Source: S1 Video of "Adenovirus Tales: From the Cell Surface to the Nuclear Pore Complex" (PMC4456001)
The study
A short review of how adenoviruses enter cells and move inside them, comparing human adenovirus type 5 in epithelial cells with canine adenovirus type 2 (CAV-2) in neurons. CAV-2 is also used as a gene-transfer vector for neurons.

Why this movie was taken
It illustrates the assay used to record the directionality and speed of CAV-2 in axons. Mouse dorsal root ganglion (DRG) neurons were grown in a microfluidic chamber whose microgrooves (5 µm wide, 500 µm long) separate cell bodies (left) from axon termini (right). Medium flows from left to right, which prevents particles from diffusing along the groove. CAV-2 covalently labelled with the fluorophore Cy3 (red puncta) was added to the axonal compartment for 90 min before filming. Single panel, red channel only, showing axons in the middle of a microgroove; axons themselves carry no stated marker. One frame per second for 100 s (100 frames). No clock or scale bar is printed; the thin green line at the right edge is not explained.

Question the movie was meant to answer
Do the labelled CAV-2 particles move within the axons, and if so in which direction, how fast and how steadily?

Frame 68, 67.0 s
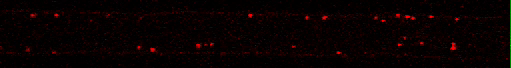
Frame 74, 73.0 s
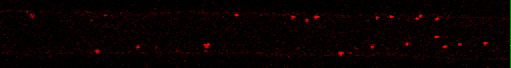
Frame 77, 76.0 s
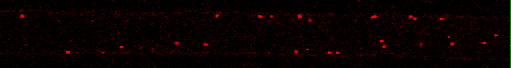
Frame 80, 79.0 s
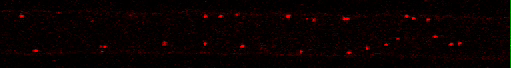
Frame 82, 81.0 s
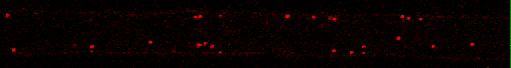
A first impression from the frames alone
Supply of CAV-2 carriers on one axon path almost stops for about 25 s, then resumes with a close pair. Seen: until about 67 s this stretch nearly always holds carriers coming from the termini. In the sampled frames at 70, 73, 79, 81, 82, 84, 87, 90 and 93 s it is empty, and only one carrier appears just inside it, at 76 s. A new punctum enters at 96 s and a close pair is present by 99 s. The lower path still receives carriers during this time. Photobleaching is a poor explanation, because new arrivals come from outside the view and the other path is still supplied. Inference: virus may leave the terminus in bursts, from pulsed endocytosis, batch release of carriers or a temporary upstream hold-up in one axon. The notes say that virus keeps arriving but do not mention this gap. One gap could be chance.

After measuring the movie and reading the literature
Virus traffic into one axon path briefly thins
On one of two axon paths, bright labelled virus stopped entering the view for about 38 seconds and then returned as a close pair; an empty stretch almost as long forms inside the view when moving virus is held up, so pulsed release at the axon ending is not needed to explain it.

Did virus supply to one axon path lapse, and does that say anything about release at the terminus? The second part cannot be tested here: the terminus is out of view, and there is one gap, on one of two paths, in one movie.

The lapse itself is real. Of 15 hand-scored entries of bright puncta at the right edge of the upper path, 12 fall in the first 58 frames, none in 59-96, and three in 97-99, including a close pair. The edge strip is empty of detected puncta for 31 frames. The entry gap is longer than the first reader wrote, because carriers already in view took about ten seconds to leave; the carrier at 76 s is an old one stepping back. The lower path is busiest at frames 71-80, although it thins too after about 84. Steady brightness and absence of repeated frames argue against an artefact. One dim carrier probably crosses at frames 85-92, clear only in a window chosen afterwards.

A special cause is not needed. On this same path, bright carriers at x 410-435 are never absent for more than 6 frames before frame 60, yet just past the place where they dwell, strips are empty of bright carriers for 28-32 frames. A hold-up seen inside the view thus makes a void nearly as long as the edge gap. That the edge gap arose this way, outside the frame, is inference.

Several measurements pull the other way. With 50-pixel strips, the edge run is the longest on the upper path at two of three thresholds; with 18-pixel strips, 3, 10 and 14 of 26 others are as long. The lower path rarely shows such runs. If the 15 entries are independent, p is about 0.01 (0.02 for two paths); grouping bunched entries gives 0.08 (0.15), and counting the dim carrier 0.11-0.36. The gap was picked after viewing. Batch release therefore stays possible, at about 15%.

The source paper gives direction and speed only. The still in Fig 2B matches frame 73, inside the gap, and its kymograph appears to merge both paths; Fig 1 does not show this experiment. The nearest paper opened shows CAV-2 pausing and resuming in motor axons; neurotrophin carriers do likewise in DRG microchannels, and terminal activity sets average retrograde flux in hippocampal neurons. What is left as new is one second-scale entry gap, most simply an ordinary fluctuation in stop-and-go traffic.

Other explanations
1. Pulsed uptake or batch release at the terminus (about 0.15). For: 12 bright entries in 58 s, none in 38 s, then three within 3 s including a pair; ungrouped p = 0.0095. Against: terminus not filmed; an internal hold-up makes a similar void; significance goes after grouping or counting the dim carrier. Not excluded.
2. General fall in supply to both paths (about 0.07). For: the lower path also thins after about frame 84. Against: the lower path is busiest at frames 71-80 while the upper edge is empty; upper path refills at 97.
3. Imaging artefact: focus, bleaching, skipped frames (about 0.03). Against: no repeated frames and steady brightness; bright puncta on the lower path in the same frames; upper-axon haze stays visible.
4. Dim carriers filling the gap (about 0.03 as the whole explanation). One probable crossing; no more found.
5. Fast carriers missed between the first reader's stills: rejected by full-rate viewing.

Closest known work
Nearest: PMC2677547 (passages opened): CAV-2 in motor neuron axons, retrograde-biased, with carriers pausing and resuming; 0.2 frames/s. Same virus and stop-go movement. Left as new: only the second-scale entry gap on one DRG axon path, counted once.
PMC9008462 (passages opened): BDNF quantum dots in DRG axons in microchannels, active runs interspersed with pauses. Same neurons and device type, different cargo; no such gaps in passages read.
PMC5427517 (passages opened): retrograde endosome flux set by presynaptic activity in hippocampal neurons. Makes terminal control plausible; reports average frequency, not gaps in one axon.
PMC4039462, PMC6070286, PMC4148448 (openings seen in search only, not opened): neurite blocks of vesicle transport; live rabies virus transport.

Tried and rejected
Automatic tracking with gate crossings: loses many carriers (4 crossings at x=500 against 15 by hand), so its gaps and p values (0.10-0.82) are weak evidence; edge entries were hand scored. Threshold 60 includes speckle, so 80 and 100 were also used. Strip width matters: 18-px strips make the edge gap ordinary for the upper path, 50-px strips make it the longest at two of three thresholds; both are reported. Line search over the whole gap: not above its shuffles. Speed in microns not calculated because no scale is printed.

